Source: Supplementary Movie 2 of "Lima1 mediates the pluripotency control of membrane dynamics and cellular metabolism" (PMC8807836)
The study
The authors map where Lima1 is expressed in early mouse development, delete it in mouse embryonic stem cells (ESC) with CRISPR/Cas9 (exons 4 and 5 removed), and test what it does in cytoskeletal behaviour and metabolism.

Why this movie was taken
To examine a possible role in cell migration, ESC colonies were dissociated and single cells were filmed. This movie shows Lima1 knockout ESC; a companion movie shows wild-type ESC. It is a single greyscale panel that appears to be transmitted light, with no fluorescent marker. The printed clock runs from 0 to 120 s over 25 frames, so about 5 s per frame. Scale bar 10 µm. The red arrowheads were added by the authors to point out particular cells. No drug treatment is mentioned for this movie; the exact parental ESC line is not stated.

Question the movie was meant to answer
How do single ESC lacking Lima1 look and behave over two minutes, and does this differ from cell to cell?

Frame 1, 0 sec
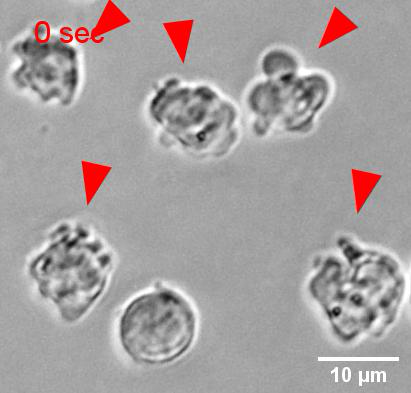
These are single mouse embryonic stem cells, newly separated from their colony and so without the E-cadherin contacts that normally organise their cortex. Beneath each membrane, a thin actin mesh pulled on by myosin II sets surface tension and is tethered to the membrane by linkers such as ezrin. Where the mesh tears or detaches, cytoplasmic pressure inflates a bleb, and new actin then assembles beneath the membrane and draws it back. In other work Lima1 (EPLIN) cross-links and stabilises actin filaments, inhibits Arp2/3 and binds α-catenin at junctions [PMC13329885], so its loss could plausibly alter cortical stability. The movie tests how knockout cells shape their surface over two minutes.

The cells already differ. The five arrowed cells, which the authors mark as blebbing, have lobed, uneven surfaces: one (the necked cell) carries a smooth dome about 4 µm wide, pinched only slightly at its base, as expected of a bleb, while others bear clusters of small knobs or deep folds between lobes. The unmarked cell is a smooth sphere about 9 µm across with only a tiny bump, suggesting an evenly tensed cortex despite the same deletion. One frame cannot separate active blebbing from fixed deformation, and dissociation stress or early apoptosis could also produce such lobes.

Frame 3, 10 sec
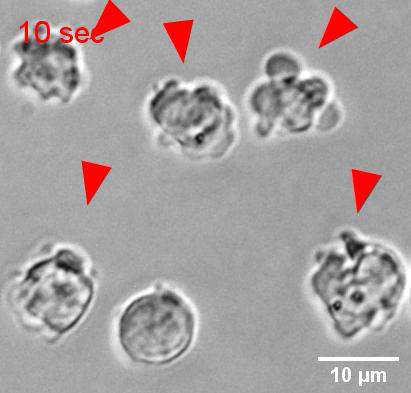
At least one knockout cell is actively blebbing rather than holding a fixed lobed shape. The necked cell pushes out a second, smooth bleb on another flank, about 2 µm across by 5 s and 3 µm by 10 s. Such quick, rounded growth fits pressure-driven membrane separation from the cortex better than actin-driven protrusion; blebs on dissociated human ESC take about 8 s to form [PMC6414319]. The adjoining lobe shrinks and crumples meanwhile, so its cortex is probably contracting and pushing cytoplasm into the new bleb. The older dome barely changes; perhaps its cortex has not begun to retract it.

The lower arrowed cell next to the smooth sphere changes most. It loses its crown of knobs and by 10 s shows a dome about 3 µm wide at the top and a margin of pale lobes on the flank away from the sphere. Its whole internal pattern is replaced at each 5 s step and its body shifts about 3 µm while its neighbour stays put, so rolling or a focus change probably brought some of these lobes into view; this is not clear evidence of migration. The unmarked sphere keeps its outline, so deletion alone does not force continuous blebbing.

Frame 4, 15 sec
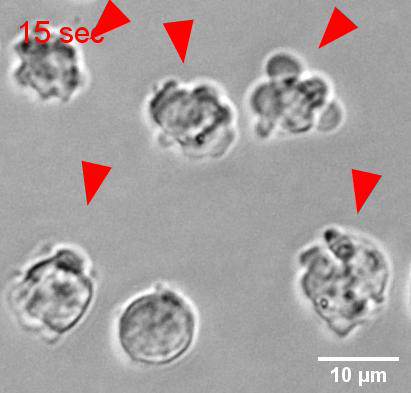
The knockout cell at the far right now remodels fastest, reshaping its whole surface within 5 s. The dark wedge in its upper cleft gives way to a finger-like lobe about 3 µm long, and the small knob beside it widens into a short flap. Its upper body moves nearly 2 µm sideways, but the pointed lower end moves less than 1 µm, so the cell pivots or deforms rather than simply gliding. Uneven cortical contraction could push cytoplasm between lobes this way; a loosely attached cell tilting through focus could contribute, so migration is not shown.

The necked cell's second bleb has stalled at about 3 µm after its rapid growth. Local pressure has probably come into balance with membrane tension, or a new cortex has begun to form beneath it; neither bleb is retracting yet. The arrowed cell beside the smooth sphere, which shifted earlier, now stays put, arguing against sustained migration, and the sphere remains quiet.

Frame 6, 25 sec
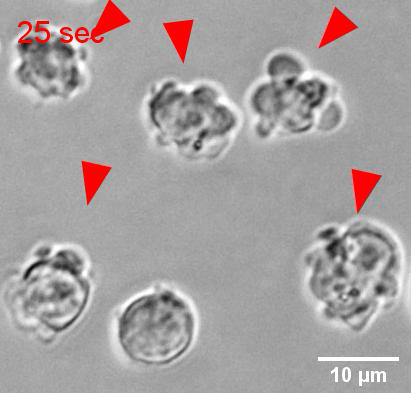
Blebbing now involves several knockout cells, each on its own schedule. In the middle upper cell, dense cytoplasm pushes into a pale bulge on the flank facing the necked cell between 15 and 20 s, rounding it into a lobe about 3 µm wide and advancing its edge by a little over 0.5 µm, while the pale dome below recedes slightly; cortical contraction is probably driving cytoplasm into a weak spot. The arrowed cell beside the smooth sphere adds a knob 1–2 µm across next to its dome between 20 and 25 s.

The far-right cell changes most before 20 s. Its upper flank swells into a broad dome with a dark arc beneath the outer edge, perhaps cortex left behind as membrane lifts away, though refocusing could reveal a similar line. Its finger-like lobe collapses to a compact flap. The pointed end and nearby granules swing back, by about 1.5 µm and 0.5–2 µm, against the sideways shift of the previous 5 s, while the flap continues the other way. Top and bottom moving in opposite directions means that the cell pivots or rolls on the spot rather than gliding.

The necked cell's two main blebs persist, so any cortex rebuilt there has not retracted them. The unmarked sphere remains quiet.

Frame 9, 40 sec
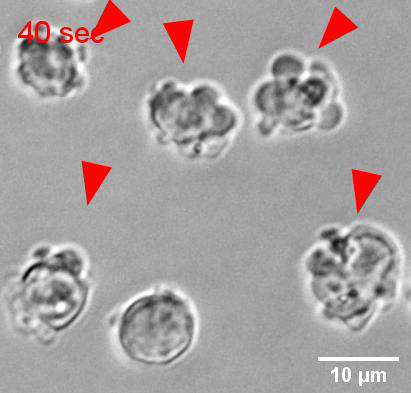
The knockout cells are now blebbing in place, opening new sites while older blebs persist. The far-right cell fills a lobe about 4 µm wide on its inner flank: dense cytoplasm appears inside the pale margin by 30 s, spreads outward, and occupies a rounded bulge by 40 s. Its pointed end barely moves, so this looks like pressure redistributing contents within the cell, not the whole-cell shift seen earlier.

The necked cell raises a third smooth bleb, 2–3 µm wide, between its two older ones by 35 s. It rises over the crumpled lobe, which has condensed into a dark, compact ring; this is probably contracted cortex from which the membrane has lifted. The oldest sphere narrows only slightly, perhaps the start of slow retraction.

A tiny knob appears beside the smooth sphere at 40 s, but it could be a small bleb or passing debris. The sphere otherwise keeps its round outline, and no cell clearly migrates.

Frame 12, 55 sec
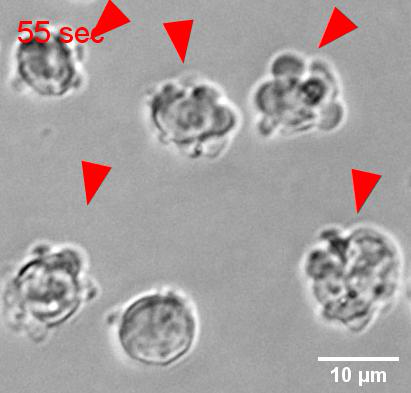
The knockout cells keep starting small blebs while older ones either settle or shrink, so cortical failure and repair are probably running side by side. The arrowed cell beside the smooth sphere sprouts a knob on its facing flank by 45 s, about 1.5 µm wide at 50 s. Its body edge there moves back 0.6–0.7 µm, but the far margin and internal structures shift the same way by the same amount, so the whole body moved; local contraction behind the knob is not shown. The upper-left cell's folded outline becomes rounder, and by 50–55 s a pale knob about 1.5 µm wide bulges from its lower flank.

The middle upper cell draws in an upper lobe to a dense spot while a pale bulge rises in the neighbouring cleft and its lower pale dome shrinks further; rebuilt cortex may be contracting and driving fluid toward the cleft.

In the far-right cell, the outer part of the arc beneath the dome fades between 50 and 55 s and granular cytoplasm reaches the edge, as expected if abandoned cortex disassembles locally, though a focus change could also hide it; the inner part of the arc remains.

The necked cell's blebs barely change. The sphere's knob stays in place, making passing debris less likely.

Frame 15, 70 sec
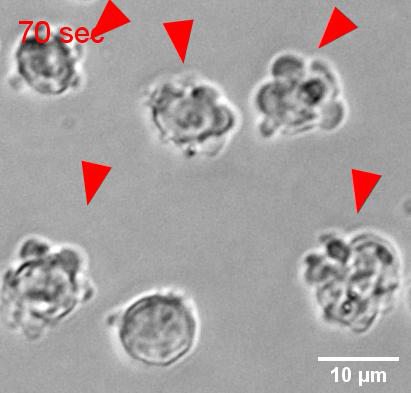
The knockout cells start another round of blebbing at sites beside older protrusions, so their cortex probably keeps failing locally. In the arrowed cell beside the smooth sphere, a knob at the top enlarges from about 2 µm to a lobed bleb 3–4 µm wide, mostly after 65 s. Its internal bright crescent shifts just over 1 µm toward that side, consistent with cytoplasm being pushed there, though the body moves about 0.5 µm the same way.

In the far-right cell, a dense patch about 2 µm long appears under the dome by 60 s and stays. Then, between 65 and 70 s, the dark wedge in the upper cleft rounds into a bleb nearly 3 µm across, the dome drops by almost 1 µm, and its arc doubles along the edge. Pressure refilling a folded lobe at the dome's expense would explain this, but internal granules change focus at the same step, so the cell has probably tipped as well.

The middle upper cell's upper lobes shrink into a ragged, finely knobbed edge, as contracting cortex might produce. The upper-left cell keeps its pale flank knob. The necked cell's blebs and the sphere hardly change.

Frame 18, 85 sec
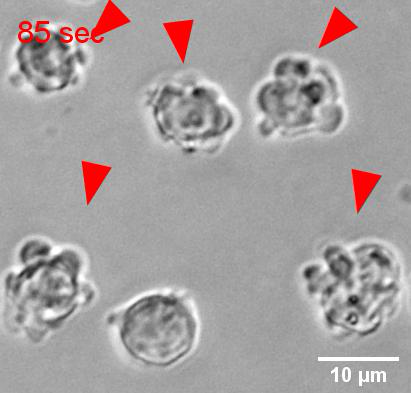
The necked knockout cell's oldest bleb finally remodels: it stays a smooth dome through 80 s, then within 5 s becomes shorter and two-lobed, with a dense spot in one half. New cortex beneath its membrane has probably begun contracting unevenly, though a small secondary bleb overlapping it could look similar. Its neighbouring blebs persist, so each bleb appears to run its own repair cycle.

In the middle upper cell, the flank lobe keeps protruding, its edge falling back by no more than about 0.2 µm, while the dense line along its lower border thins and the pale dome below draws in slightly; any retraction there is slow. The far-right cell's cleft bleb elongates and becomes two-part, while its dome drops about 1 µm and its pointed end turns blunt. Two granules there separate by nearly 1 µm as both change focus, which suggests rolling or internal flow rather than simple gliding.

The arrowed cell beside the smooth sphere rounds its top bleb above a dense basal band, possibly old cortex at the neck. The upper-left cell shows a clearer knob on the flank facing the middle cell, about 1.5 µm wide, by 80–85 s. The sphere remains quiet, and no cell clearly migrates.

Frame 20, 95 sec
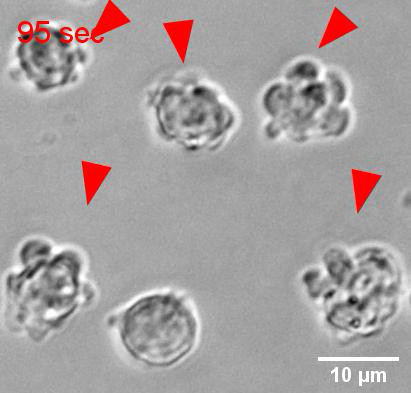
The necked knockout cell is now remodelling several blebs at once while the other cells mostly hold theirs. Its oldest bleb loses one half between 85 and 95 s, leaving a single dome about 3.5 µm wide that keeps the dense material. This fits uneven retraction by a rebuilt cortex, though turning of two overlapping blebs remains possible. Beside it, the pale third bleb gains a dense margin by 90 s and becomes separated from the lower bleb by a notch, so cytoplasm has probably entered and constrictions have sharpened between lobes. A thin membrane sheet at the cell's base also gives way to a granular bulge. The body shifts just under 1 µm toward the side of these blebs, so rolling could contribute.

In the far-right cell, the cleft bleb becomes paler and more evenly granular, and a ring-like structure about 2 µm wide comes into view within the body, perhaps a vesicle, a surface fold or a focus effect. The dome drops slightly further. The unmarked sphere stays quiet.

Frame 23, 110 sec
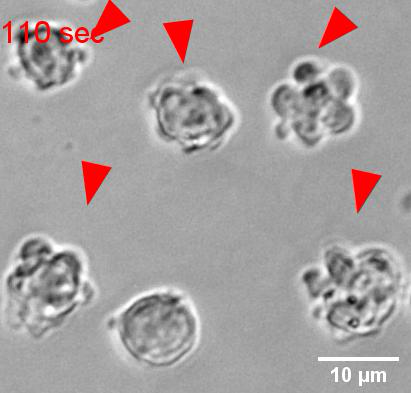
The necked knockout cell keeps redistributing its contents among lobes. Its basal bulge changes first, growing from a shallow bump at 95 s to a distinct lobe about 3 µm wide by 105 s, then slightly larger and more pointed by 110 s. The third bleb stays a narrow crescent through 105 s, then rounds out to over 3 µm within 5 s. The oldest bleb loses its pale side and becomes compact and dense, so retraction there probably helps raise pressure elsewhere, although bleb volumes cannot be measured here. The whole cell also shifts about 1 µm, so some lobes may be turning into view; this still resembles rolling more than directed migration.

In the arrowed cell beside the smooth sphere, the dark band beneath the top bleb breaks into a lobed, granular base, perhaps as old cortex at the neck rearranges. The far-right cell shows a new knob about 1 µm wide on its inner flank. The middle upper cell and the smooth sphere hardly change, so cortical activity still differs sharply between cells.

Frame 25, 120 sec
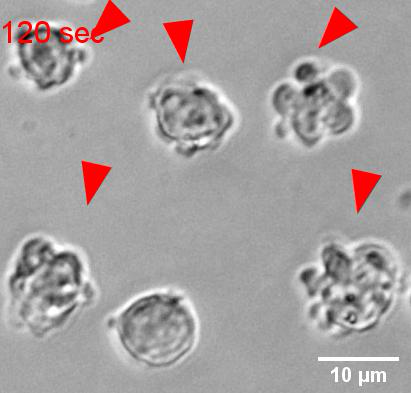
The far-right knockout cell is still opening new weak points as the movie ends. Its inner-flank knob widens slightly by 115 s, and by 120 s a second bulge about 2 µm wide rises beside it, where the smooth border of the lower lobe breaks up. Local cortical failure probably let cytoplasm escape there, though granules shift up to 0.7 µm, so tilting may contribute. The ring inside the body loses its form, making a stable vesicle less likely.

In the arrowed cell beside the smooth sphere, the top bleb loses its neck and broadens into the body, as if flow has reopened across it or retraction has begun. The middle upper cell rounds up a small basal bump. The necked cell holds its lobes; its second bleb is now 115 s old. In dissociated human ESC, blebs of healthy cells retract in about 22 s on average and apoptotic ones in about 64 s or longer [PMC6414319], so this persistence points to slow cortical repair or to early apoptosis.

Over two minutes, cells sharing one deletion range from multiply blebbing to quiet, and none clearly migrates. Attributing this to Lima1 loss needs comparison with wild-type cells.

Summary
Single Lima1 knockout ESCs shape their surface through what is probably a contest between cytoplasmic pressure and an actomyosin cortex. Where the cortex tears or detaches, membrane balloons into a bleb, and rebuilt cortex can later draw it in. Neither actin nor myosin is labelled here, so that mechanism is inferred from shape and speed.

The necked cell inflates a second smooth bleb to about 3 µm by 10 s and a third by 35 s. Its oldest bleb persists for about 80 s, then remodels and is small and dense by 120 s. The far-right cell pivots or rolls on the spot as it forms a dome by 20 s, fills an inner lobe by 40 s, rounds a cleft bleb as the dome drops at 70 s, and opens inner-flank bulges by 120 s. The arrowed cell beside the smooth sphere changes abruptly in the first 10 s, probably by rolling, and enlarges a top bleb after 65 s, which broadens into the body by the end. The upper-left cell loses its folds and bears separate small knobs from about 50 s, and the middle upper cell becomes more compact. The unmarked sphere keeps its outline, gaining only a small knob and a few tiny bumps.

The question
The movie answers the question well for shape. The five arrowed cells are lobed and change shape over seconds, with new blebs opening beside old ones (0–10, 35, 70 and 110–120 s). Behaviour differs clearly between cells: the far-right cell and the cell beside the sphere change most overall, partly by rolling; the necked cell remodels in bursts (0–10, 35, 85–90 and 110 s); the middle upper cell is nearly still after 95 s; and the sphere stays quiet throughout.

In the companion movie most wild-type ESC are round and as quiet as this sphere; one lobed cell rearranges small protrusions and another extends a pale bulge. Blebbing is therefore commoner in the knockout field, but with one small field of each type, cell health and dissociation could still differ. Wild-type mouse ESC can also bleb after dissociation, though not extensively [PMC6414319].

Migration remains unresolved. The necked cell's trailing edge moves about 3 µm between 0 and 120 s, mostly after 85 s, while the sphere moves less than 0.5 µm. This excludes stage drift, but not rolling or passive movement.

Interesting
First, several blebs persist: the second bleb of the necked cell is still present 115 s after forming. A commonly quoted cycle is 10–30 s of expansion and 1–2 min of retraction [PMC4632591], so this is not beyond the general range, but in dissociated human ESC healthy blebs retract in about 22 s on average and apoptotic ones in about 64 s or longer [PMC6414319]. Cortex may rebuild or contract slowly without Lima1, or the cells may be dying. Persistence is clear; its cause is uncertain. Membrane and Lifeact reporters, labelled myosin and annexin V/propidium iodide, in knockout, rescued and wild-type cells, would separate these.

Second, the necked cell's trailing lobes approach a dense region that stays within about 0.6 µm of its place, while blebs expand on the opposite side and carry that edge forward by up to 3 µm. This could be bleb-led displacement, with cytoplasm passing forward. My confidence is low. Longer three-dimensional imaging, tracer beads and myosin inhibition would test it against rolling or flow.

Third, the quiet sphere shows that the deletion does not force blebbing within two minutes. Cell-cycle stage, adhesion or recovery from dissociation may set cortical state. The contrast is clear, though from one cell. Cell-cycle reporters and filming the same cells for an hour after plating would test this.

